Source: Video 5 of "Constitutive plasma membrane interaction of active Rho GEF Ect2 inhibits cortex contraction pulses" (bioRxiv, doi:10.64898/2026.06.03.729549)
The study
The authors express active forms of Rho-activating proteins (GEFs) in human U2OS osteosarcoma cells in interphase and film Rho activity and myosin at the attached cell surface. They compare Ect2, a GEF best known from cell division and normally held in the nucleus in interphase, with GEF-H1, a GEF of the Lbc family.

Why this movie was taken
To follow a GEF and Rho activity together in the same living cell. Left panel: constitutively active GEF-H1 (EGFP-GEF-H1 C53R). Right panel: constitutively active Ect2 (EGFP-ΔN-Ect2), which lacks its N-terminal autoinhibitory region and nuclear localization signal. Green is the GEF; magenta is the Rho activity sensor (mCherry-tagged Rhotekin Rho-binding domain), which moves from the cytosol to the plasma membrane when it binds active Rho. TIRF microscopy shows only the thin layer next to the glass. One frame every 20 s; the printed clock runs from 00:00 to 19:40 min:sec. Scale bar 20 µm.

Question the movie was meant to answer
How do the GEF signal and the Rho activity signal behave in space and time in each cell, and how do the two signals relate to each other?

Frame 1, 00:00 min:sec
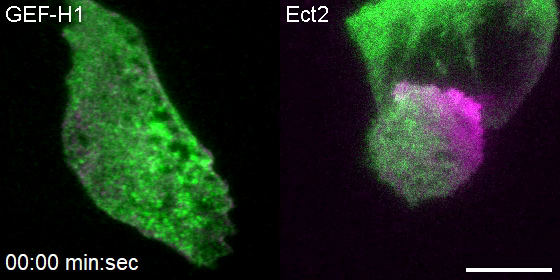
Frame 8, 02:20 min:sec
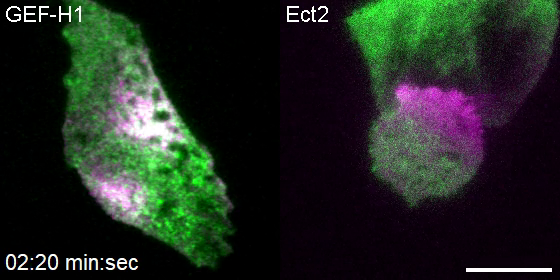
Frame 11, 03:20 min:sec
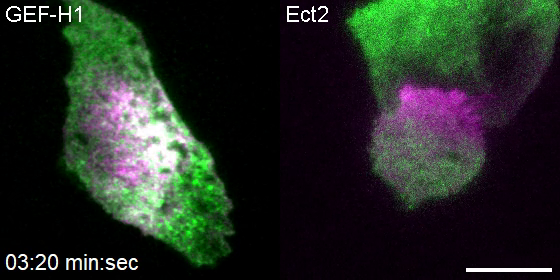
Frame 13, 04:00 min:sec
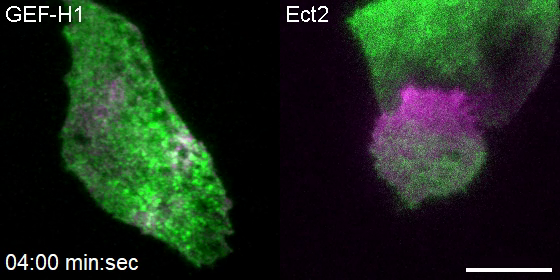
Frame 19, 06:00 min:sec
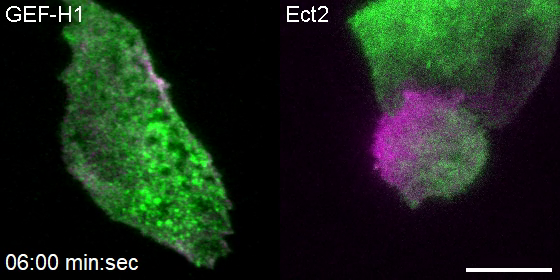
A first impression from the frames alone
Ect2 is sparse where Rho is active, and this inverse pattern travels around the cell with the Rho zone. Seen: at 00:00, 06:00, 10:40, 15:40 and 19:40 the Rho-rich cortex is relatively poor in the expressed, active GEF, and Ect2 prevails opposite. The relation reappears at each new position, so it is not a fixed expression or adhesion gradient. Established: a GEF that drives Rho locally is normally expected to be enriched with its product, and GEF-H1 in the other panel rises with Rho. Inference: the Rho-active cortex may remove Ect2, which would be a negative feedback at the level of the activator. One route is a change in anionic lipids, since Ect2 binds membrane through its PH domain and polybasic region. The alternative is that a dense cortex or altered glass distance keeps cytosolic Ect2 out of the TIRF layer.

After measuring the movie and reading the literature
Active Ect2 runs opposite to Rho wave
In both filmed cells where active Ect2 and a circling zone of Rho activity can be compared, the Ect2 signal is lowest in or just behind that zone; the paper reports this itself, and its one side-view movie suggests, without proving it, that much of the dip comes from the cell body leaning away.

No inert volume or membrane marker was found in a wave-forming cell, so the cause of this pattern is untested. The pattern itself is real and already reported by the authors.

A GEF that switches Rho on is usually expected where Rho is active, and GEF-H1 in the left panel rises with Rho (block correlation +0.66). Active Ect2 does not. The Rho zone makes about one circuit of the attached edge, and in 24 of 24 sectors Ect2 falls as Rho rises (median r -0.74). Subtracting each position's average leaves r -0.66, so the relation moves with the wave. A second cell, in Movie 6, behaves alike over almost two rotations (-0.98): 2 of 2 testable cells.

The signals are not exact mirrors here. The Ect2 minimum trails the Rho maximum by about 100 s, and in 2 of the 5 frames the reader named, Ect2 is equal in the most and least Rho-rich sectors. In Movie 7, without waves, the relation is positive.

The authors call the dynamics 'nearly perfectly anti-phasic' and plot both cells in Fig. 3H and Fig. S3.

The reader proposed that active Rho cortex removes Ect2. The one confocal cell, Movie 4, favours a plainer cause. It rocks, and its body leans away from the myosin-rich side, leaving a thin sheet nearly free of Ect2. The body centre opposes myosin (-0.87) and basal Ect2 follows the body (+0.89). The two ideas predict different things where body still lies above active cortex. There, basal Ect2 was unchanged from low to high myosin (46.2, 45.8, 45.3), while without body overhead it was 22.8 even at high myosin. Given body, myosin adds nothing (partial r -0.01); given myosin, body still matters (+0.51).

Several results limit this. The plain myosin-Ect2 correlation in that rendering is only -0.08. It is a projected, compressed view with no Rho channel, and blur along the optical axis would hide loss confined to the membrane. Ideal TIRF should depend little on thickness, and some Ect2 sits on the membrane. I put geometry as the main cause at about 60% and Rho-driven removal at 18%.

A cheap decisive test is to film a free fluorophore and a membrane marker with active Ect2 in a rocking cell. An equal dip in the free fluorophore would mean the antiphase says little about Ect2 binding.

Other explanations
(1) Active Rho or its effectors remove Ect2 from the membrane (first reader), about 18%. For: Ect2 minimum follows the Rho maximum by 100 s (main movie) and 20 s (Movie 6) in 2 of 2 cells; losing the PBC anchor abolishes slow waves and gives in-phase pulses. Against: in 1 confocal cell basal Ect2 does not fall with myosin while body is overhead; contraction moving the body gives the same order. Needed and not possible here: lipid or charge probe, acute Rho recruitment, ROCK inhibition. 
(2) Slow activation: Ect2 first, Rho minutes later through other regulators or spatial constraints (authors), about 10%. For: Ect2 phase is ahead in the travel direction in 2 of 2 cells. Against: near half a turn, leading and lagging cannot be separated. 
(3) Dense actomyosin excludes Ect2, about 10%. For: myosin-Ect2 r -0.93 in Movie 6. Against: Ect2 minimum precedes the myosin maximum by about 60 s there; no myosin dependence under the body in Movie 4. 
(4) Display, bleed-through, bleaching or fixed gradient, about 2%. Against: steady neighbour, authors' plots agree, static map removed.

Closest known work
Nearest: source preprint 10.64898/2026.06.03.729549 (opened): same result, same cell. Left over: only the unproven link to body tilt and the 100 s lag. 
PMC9206115 (opened, selected passages): Ect2-induced Rho waves chased by RGA-3/4 and F-actin; Ect2 antiphase not seen in passages read. 
PMC4905281 (opened, selected passages): review; Ect2 overexpression elicits Rho waves followed by inhibitory F-actin; no Ect2 depletion in passages read. 
PMC7710677 (opened, selected passages): GEF-H1 is recruited by active Rho with myosin as negative feedback; opposite GEF behaviour. 
PMC12324453 (not opened, search summary only): membrane composition affects Rho patterning in an artificial cortex; a lead for the lipid idea.

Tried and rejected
Fixed gradient: rejected. Saturation, global bleaching, focus: rejected. Exact mirror at every named time: rejected, 2 of 5 frames equal. Shared volume from Rho-poor sectors: r +0.24, uninformative. Local myosin against basal Ect2 in Movie 4: only -0.08; right-edge zone -0.14 at zero lag, so a simple local antiphase was not reproduced in that rendering. Basal Ect2 against body lag differs between sides (+2 and -5 frames), so order there is not firm. The footprint mask in a check covered 99% of the window, so its no-body, low-myosin bins may include empty glass; only the high-myosin bin is used. Movie 6 unmixing is nominal; raw channels agree.

